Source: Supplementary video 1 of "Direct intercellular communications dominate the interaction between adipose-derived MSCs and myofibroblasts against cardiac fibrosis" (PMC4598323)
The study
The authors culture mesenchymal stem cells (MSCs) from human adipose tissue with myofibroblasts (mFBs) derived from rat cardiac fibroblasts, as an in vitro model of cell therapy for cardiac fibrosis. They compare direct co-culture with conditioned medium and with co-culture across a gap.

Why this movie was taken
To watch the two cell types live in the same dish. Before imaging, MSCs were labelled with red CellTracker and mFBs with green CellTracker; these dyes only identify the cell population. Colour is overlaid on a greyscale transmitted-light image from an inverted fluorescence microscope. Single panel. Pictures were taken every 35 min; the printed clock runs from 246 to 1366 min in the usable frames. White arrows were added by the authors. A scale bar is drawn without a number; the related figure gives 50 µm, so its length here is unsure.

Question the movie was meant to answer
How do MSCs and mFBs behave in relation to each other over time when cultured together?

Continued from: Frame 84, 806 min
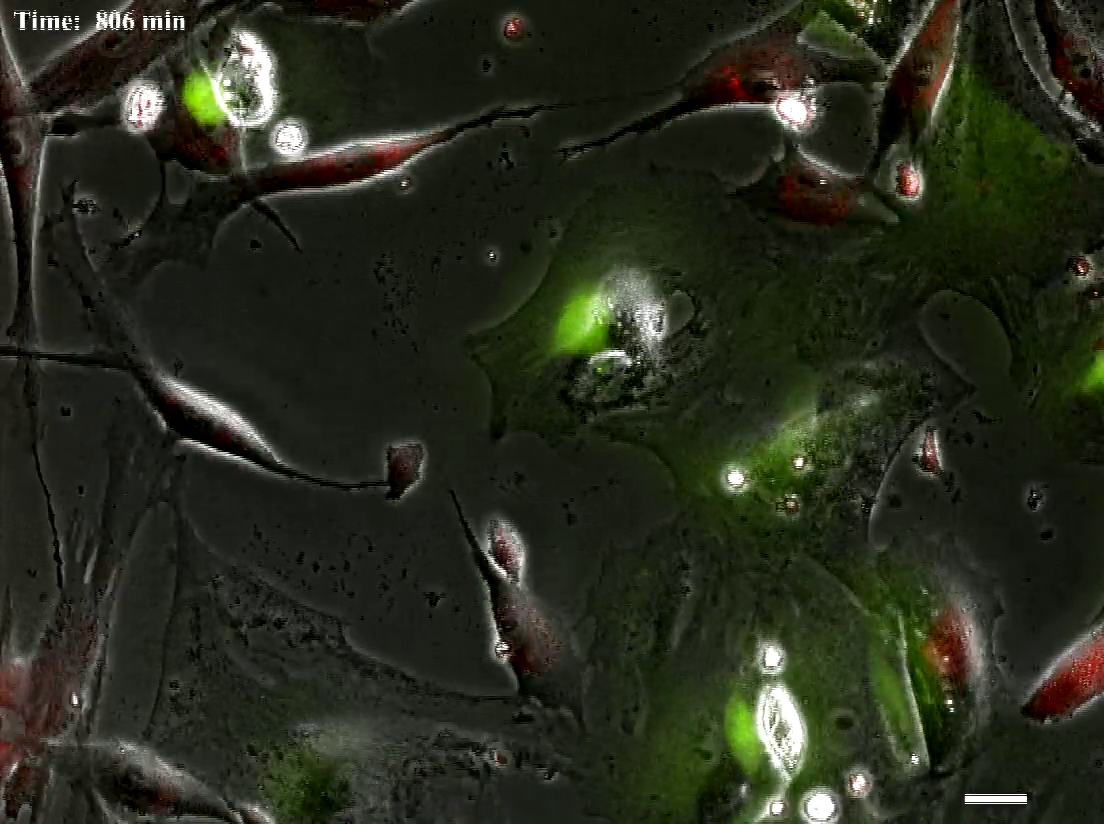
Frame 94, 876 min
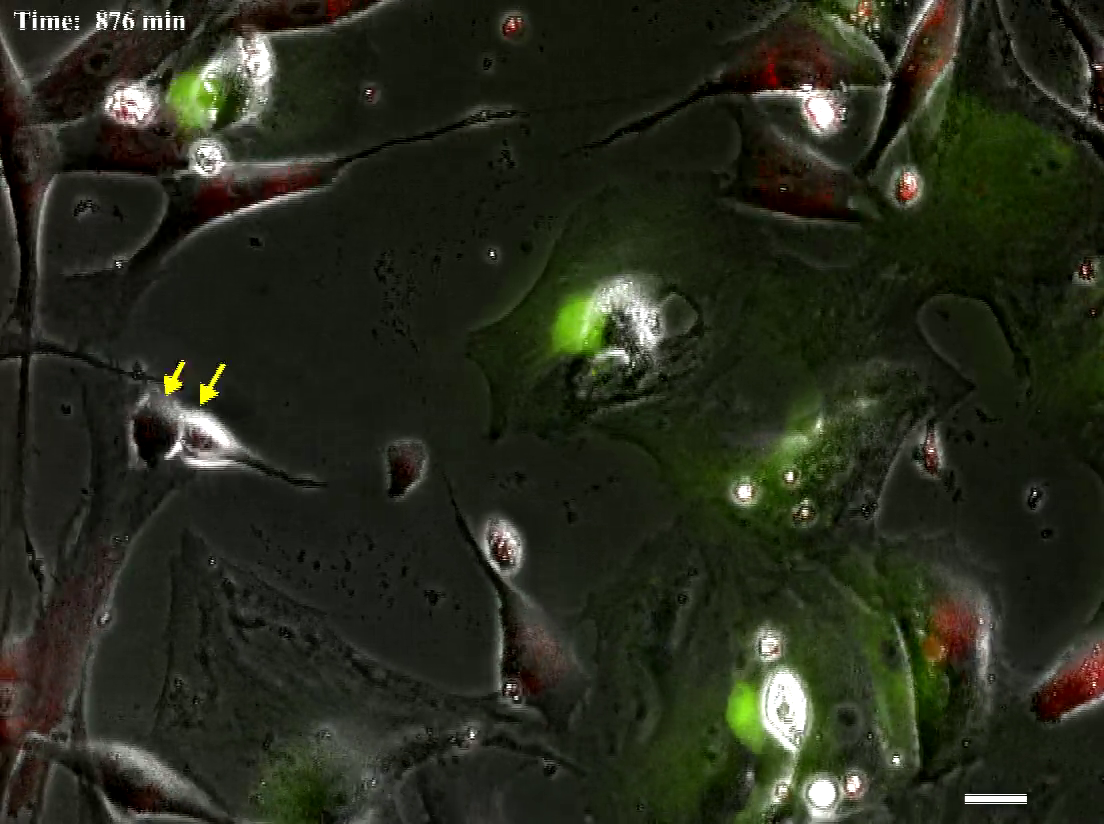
The spindle MSC has probably divided on open substrate, away from any mFB. By 841 min it withdraws the process it had just extended toward the upper-left MSCs, and its body becomes shorter and thicker; by 876 min two compact bodies lie side by side at the arrows, with a sharp boundary between them, and each carries the tracker. This fits mitotic rounding, in which adhesions loosen and the cortex tightens, followed by cytokinesis. No chromosomes are labelled and metaphase falls between frames, but no second MSC is seen approaching, so overlap is less likely.

The narrowing I called turning was therefore probably partly preparation for division. The tail pulls free of the dye-bearing body by 841 min, which stays where it was, so that hold was temporary. The tail itself persists on one daughter.

The MSC beside the upper-left mFB loses a short side process and shifts back, while the elongated MSC's body follows its lamella into the space below it. The upright MSC's mFB contact holds, and the lower-left mFB's flank draws in a little farther. One division shows this MSC can still proliferate, not that mFBs prompted it.

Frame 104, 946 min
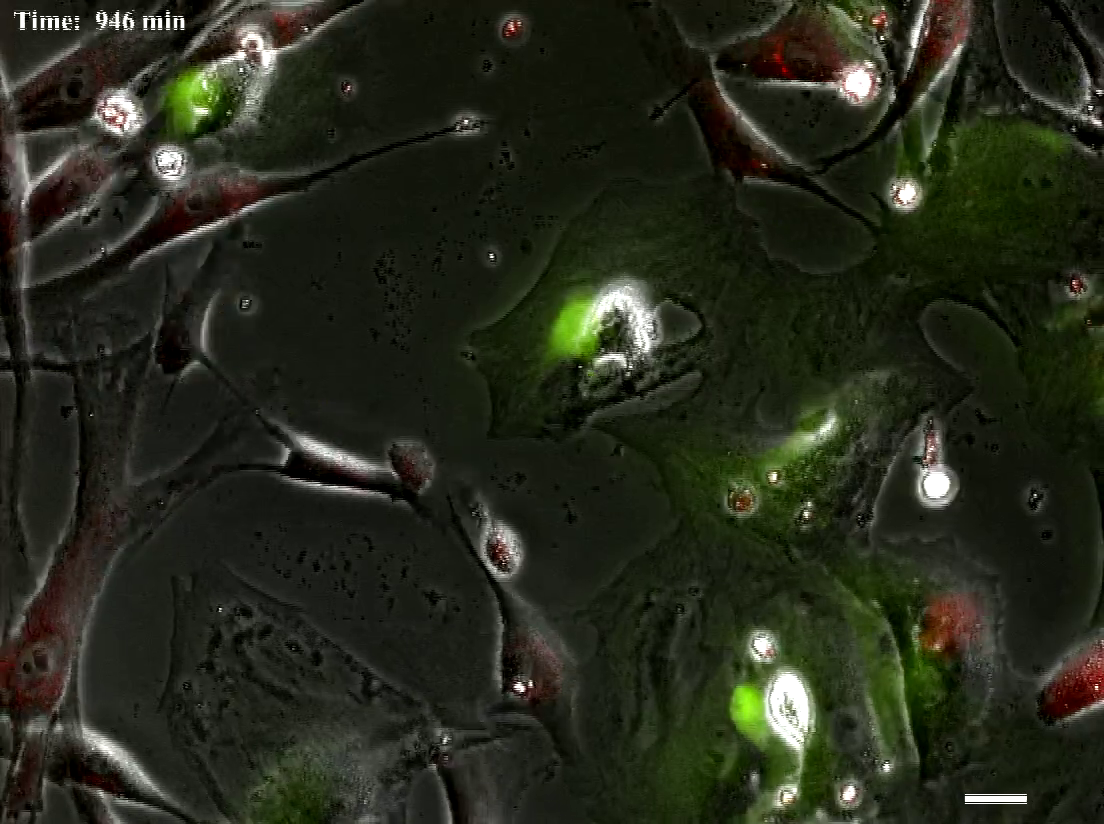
The two bodies behave as viable daughters, respreading and moving apart, which strongly supports division over overlap. By 911 min one has sent a ragged, broad front toward the MSCs beside the upper-left mFB, while the other has elongated the opposite way along the inherited tail's course. Exit from mitosis probably restores adhesions and actin-driven protrusion, with the two fronts pulling in opposite directions. By 946 min a thin strand still joins them, either a stretched retraction fibre or the last intercellular bridge.

The second daughter reaches the same stationary dye-bearing body its mother's tail had touched, perhaps following adhesive residue, and its tip nears the upright MSC's tail. Its rear also keeps a thin process against a large MSC. The first daughter's front reaches MSCs, so neither is yet clearly in contact with an mFB.

The broad MSC near the upper-right mFB narrows into a spindle. It already touched that mFB's edge at 876 min, and this attachment is drawn out into a process.

The central mFB opens a slit beside its thick cell body by 911 min, wider at 946 min, before either daughter arrives. Its own contractile tension is the likeliest cause.

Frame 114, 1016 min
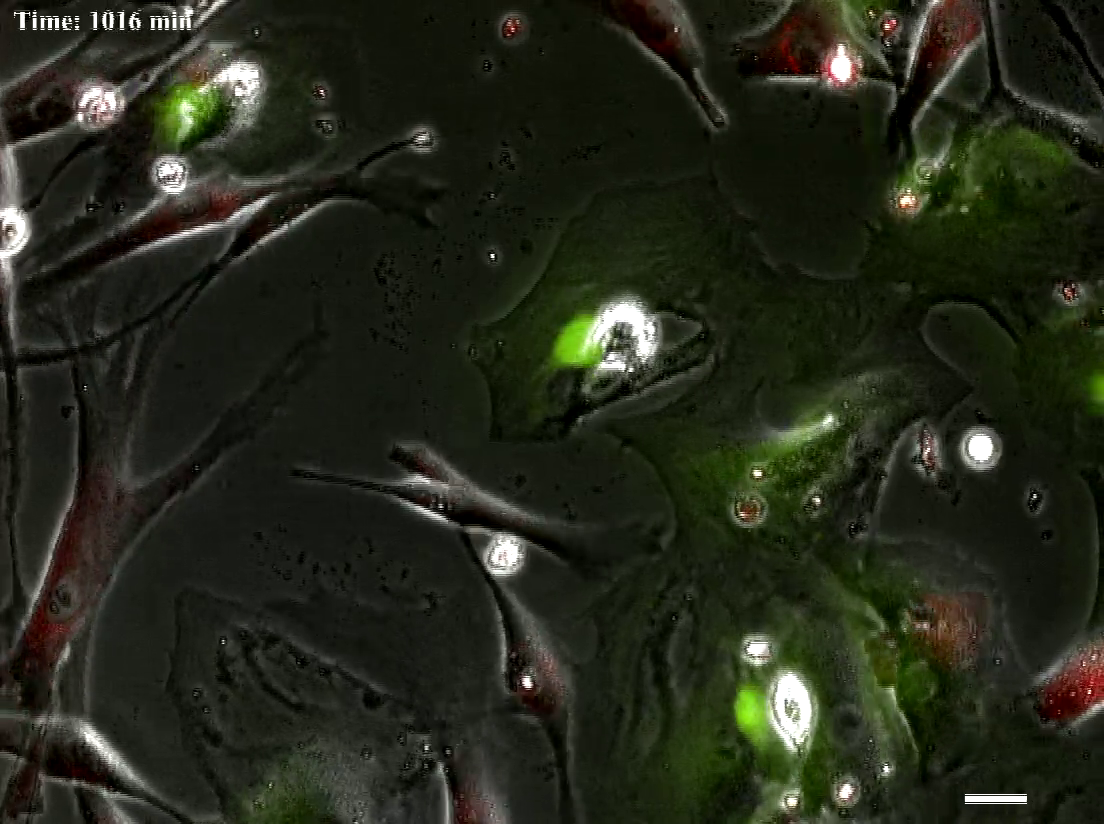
The daughters complete their separation and take different partners. By 981 min the joining strand is gone. The first daughter's front slides along the elongated MSC beside the upper-left mFB, and by 1016 min its body lies against that MSC with a lamella spreading beyond. It is probably using its neighbour as a guide, while another MSC's long process touches its rear.

The second daughter crawls the other way. Its rear frees itself from the large MSC and a thin new lamella reaches the cleft between the central and lower mFB edges by 1016 min, apparently regaining the lineage's mFB contact. The large MSC extends a process into vacated space, so free substrate may also steer these moves.

The MSC that has lain against the lower-right mFB since 246 min changes suddenly. Between 981 and 1016 min its tracker signal falls by about 30% and becomes mottled, while a nearby MSC's does not fall; small tracker-bearing fragments appear over the mFB's body. Sudden flattening, breakdown or passage of material to the mFB would all fit.

The MSC at the upper-right mFB's edge withdraws its trailing process. An MSC near the upper-left mFB rounds up, from either mitosis or detachment. The central mFB's outer margin holds, but its slit lengthens.

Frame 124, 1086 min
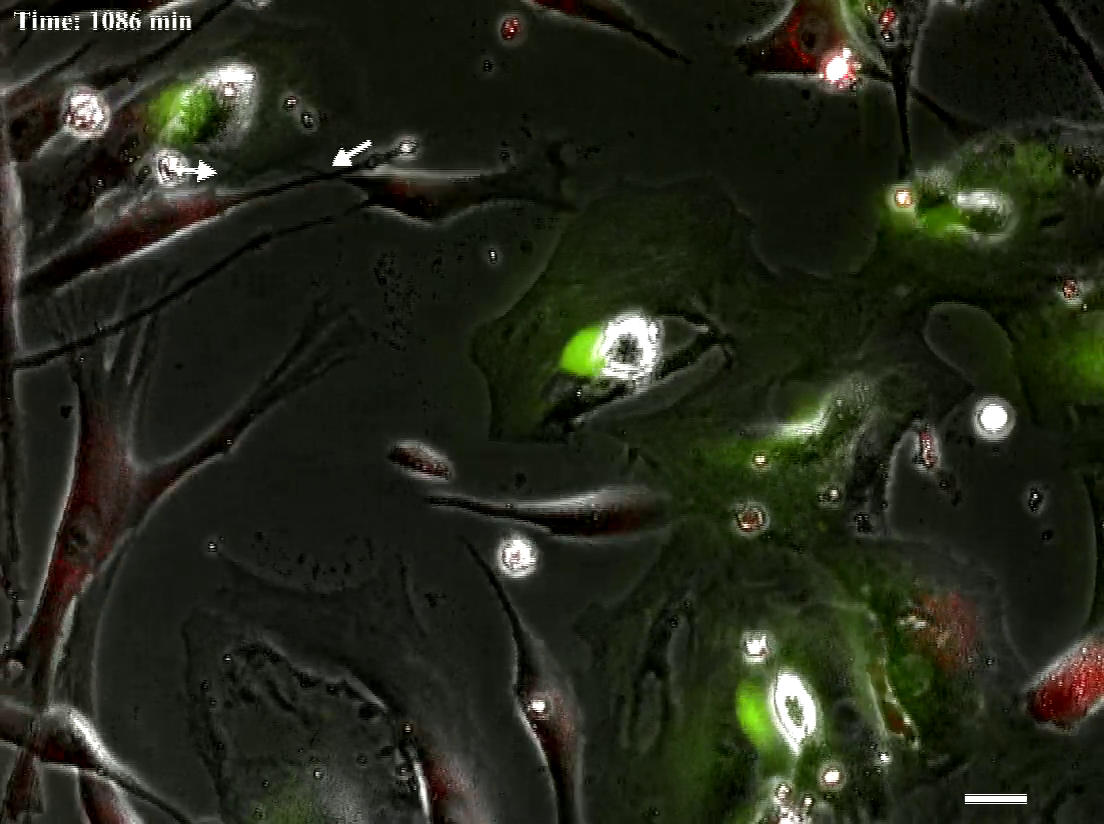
Both daughters travel farther from their birthplace, and each shows a different link with an mFB. The second daughter commits to the mFB edge. By 1086 min its body abuts the junction of the central and lower mFBs, while its tail shortens and moves clear of the dye-bearing body. The front probably adhered and actomyosin pulled the rear free. It also parts from the upright MSC, which slides down along the lower mFB.

The first daughter slides past its elongated neighbour, and its broad front nears the central mFB's upper margin. Its contact with that neighbour was therefore probably guidance or passage, not partnership. The very long process trailing toward its rear comes from another MSC at the edge of the view, and its tip stays close behind the daughter. The elongated neighbour's own thin process, between the arrows, runs along the upper-left mFB's border.

The upper-right mFB's cell body becomes thicker by 1086 min while its outer margin holds, suggesting local contraction or early rounding. Along the lower-left mFB's edge a faint broad lamella spreads upward; by 1086 min it is continuous with an MSC body below, so an MSC is crawling along this mFB. The rounded MSC has moved to the edge of the view, so its fate cannot be read.

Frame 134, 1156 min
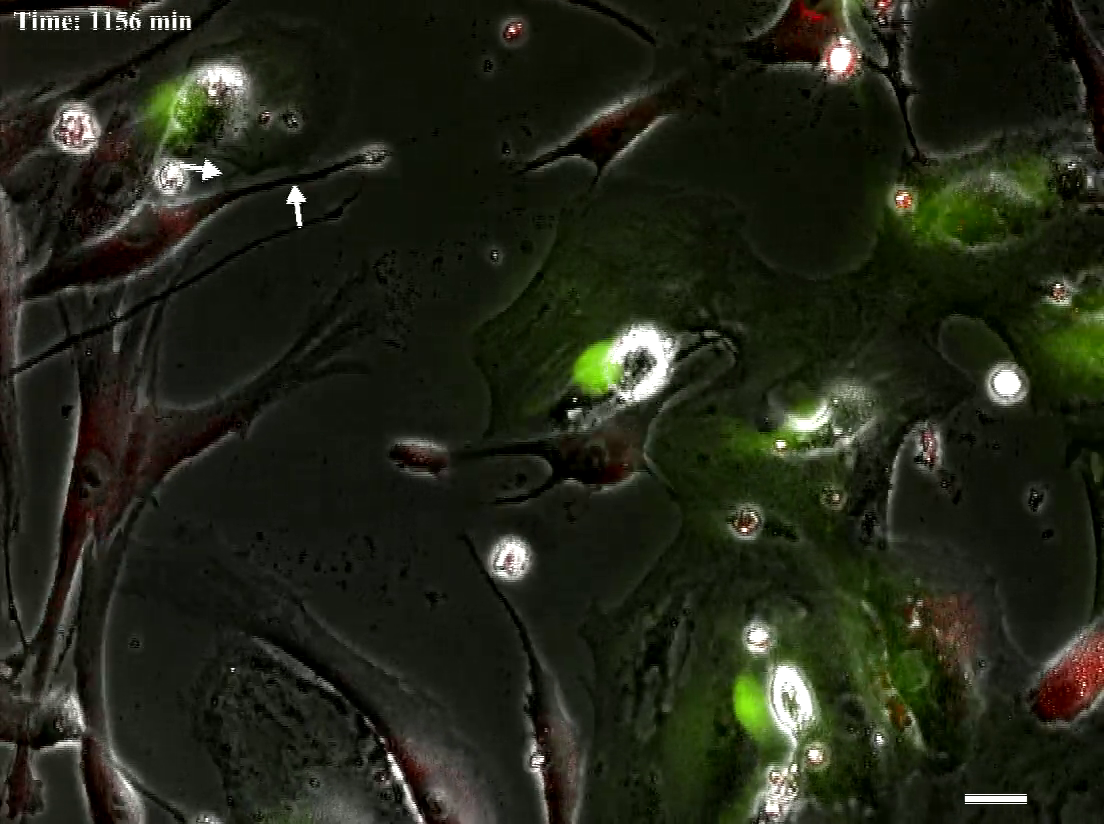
The second daughter moves deeper into the central–lower mFB junction as the mFB sheet opens around it. Its body broadens by 1121 min and occupies the cleft by 1156 min, where the thin mFB strip separating the cleft from the slit in the central mFB has disappeared. The slit itself opened by 911 min, before this MSC arrived, so contractile tension in the mFB probably began the opening. The MSC may have broken the last strip, or simply entered as it failed. A rear process again reaches the dye-bearing body.

The first daughter turns away from the central mFB, its rear retracting quickly, and keeps only a small side process near that margin. The other MSC's long process no longer reaches it. The elongated neighbour's arrowed process still runs along the upper-left mFB's border, a longer-lasting association.

The MSC on the lower-left mFB extends its lamella along and beyond that mFB's edge as a broad, fan-like front.

The upper-right mFB flattens again by 1121 min, so its thickening was probably a passing contraction, not preparation for division.

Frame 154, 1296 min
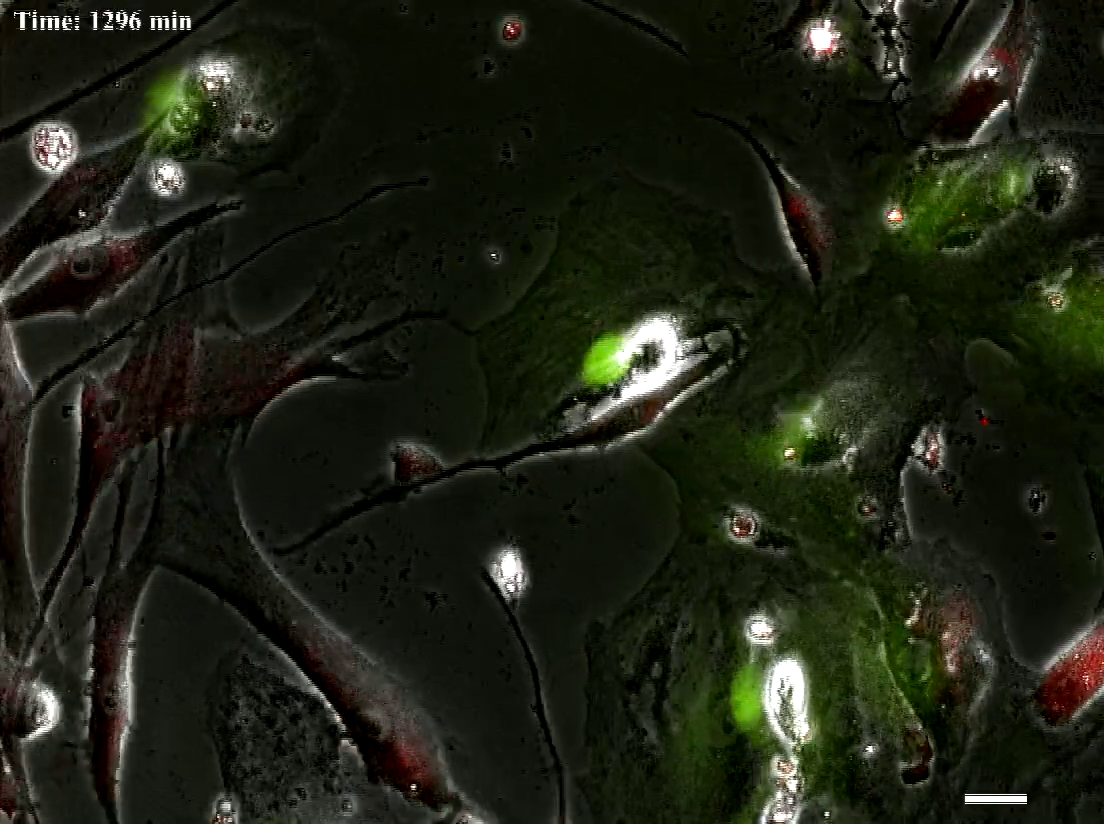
Both daughters again lie against mFBs, now by different routes. The first daughter swings away from the central mFB's upper edge by 1191 min, enters the bay between that mFB and the upper-right one, and by 1261 min presses a blunt front against the bay's floor. By 1296 min it has a narrow tip over the mFB lamellae. It probably crawled in until the margin stopped it, then refocused actin protrusion at one point. Guidance by the bay's walls could explain this without a chemical cue.

The second daughter slims by 1191 min and lies along the central mFB's slit, probably using it as a track. Its rear process lengthens past the dye-bearing body and by 1296 min meets the margin of the MSC that crawled up along the lower-left mFB. That MSC's broad front left the mFB's edge behind and reached the large MSC by 1226 min, so it traded mFB substrate for an MSC contact. The large MSC also sends a thin process to the central mFB's edge.

The elongated neighbour withdraws most of its process along the upper-left mFB, so that association was long but not permanent. The mFBs stay nearly stationary.

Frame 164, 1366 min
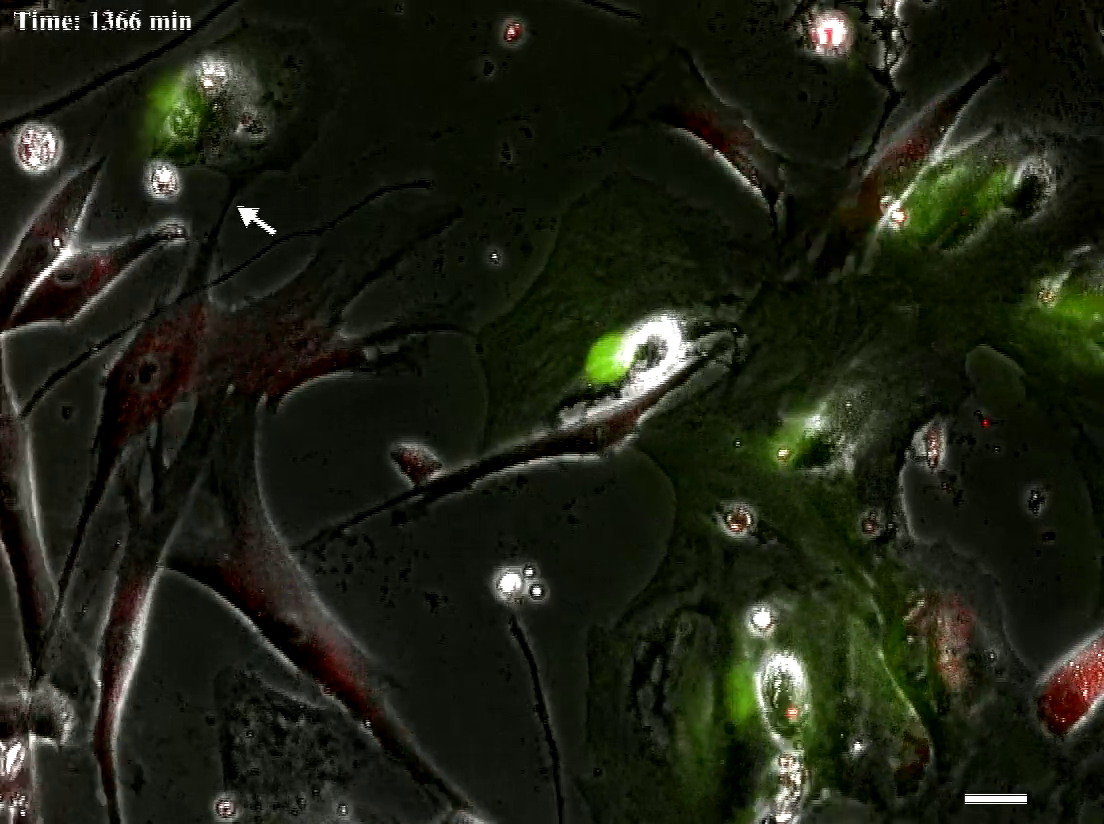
The MSCs trade places on the mFBs. The first daughter reverses out of the bay: its body backs away by 1331 min and broadens in the opposite direction by 1366 min, drawing out a thin tail still attached at the bay floor. The narrow tip I called refocused protrusion was therefore probably already becoming a rear.

Another MSC crawls down beside the upper-right mFB and, by 1366 min, spreads a fingered lamella over the vacated site, probably gripping through new adhesions.

A similar swap occurs at the upper-left mFB. The elongated MSC withdraws its tip by 1331 min, while the large MSC extends the arrowed process from among its thin upper processes to that mFB's margin. Its nucleus was already moving this way by 1296 min and continues, so the contact follows its migration rather than starting it. It also keeps a process on the central mFB, so it now touches two mFBs.

The second daughter keeps its slit contact, and the mFBs stay nearly stationary. Contacts recur and mostly turn over; without a comparison, attraction or molecular exchange remains unproven.

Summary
Mesenchymal stem cells (MSCs) crawl through a slower landscape of broadly spread myofibroblasts (mFBs). They probably pair actin-driven protrusion and adhesion at the front with rear contraction. One MSC probes the central mFB from 246 min and draws its body to the margin by 491 min. A spindle MSC holds mFB lamellae until its shaft vanishes at 596 min, then leaves by 666 min. It probably divides on open substrate (841–876 min), and its daughters separate by 981 min. One follows an MSC neighbour, then enters and leaves the bay above the central mFB (1191–1366 min). The other reaches the mFB edge by 1016 min and occupies a cleft and slit until the end. Another MSC crawls along the lower-left mFB's edge and reaches a large MSC by 1226 min.

The mFBs are not static: the upper-left body shifts slowly, a slit opens in the central one by 911 min, and the lower-left one draws in its flank (736–876 min). A small dye-bearing body lies in one place from 246 min; passing MSCs touch it, and none sheds it.

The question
The movie answers this partly. MSCs repeatedly reach, touch, crawl along and leave mFBs, mostly by their own movement (246–491, 596–666, 1261–1366 min). Many contacts are transient, but some last: the second daughter stays from 1016 min, and an MSC beside the lower-right mFB stays throughout. MSCs also trade contacts with each other, and touching mFBs does not produce lasting avoidance. The movie cannot show whether MSCs prefer mFBs, whether junctions form, or whether fibrosis falls. It has no comparison culture, junction marker or fibrosis readout.

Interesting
1. The lower-right MSC stays against its mFB, but between 981 and 1016 min its tracker signal drops by about 30% and becomes mottled, while a neighbouring MSC's does not fall. Small tracker-bearing fragments appear over the mFB at 1016 min and later shift along it. Bleaching is unlikely, since the drop is sudden and local. Flattening, MSC breakdown with uptake of debris, fusion or transfer of material are all possible. The persistence and the drop are fairly sure, the cause is not. Confocal sections with membrane, nuclear and death markers would distinguish these.

2. The central mFB's slit becomes an MSC path. It opens by 911 min, before the second daughter reaches the mFB edge (1016–1086 min), so the MSC did not start it; contractile tension probably did. The MSC may still widen it, since the last strip closing it off is lost as the cell moves in (1121–1156 min). Traction-force imaging, myosin inhibition and mFB-only cultures would test this.

3. The dividing MSC appears to keep its tail, and one daughter elongates along that course, suggesting inherited polarity or a residual adhesive track. Division is likely, inheritance tentative, since this is one event filmed every 35 min. Faster imaging of many divisions with labelled chromatin, actin and adhesions, on fresh and previously crawled substrate, would separate them.

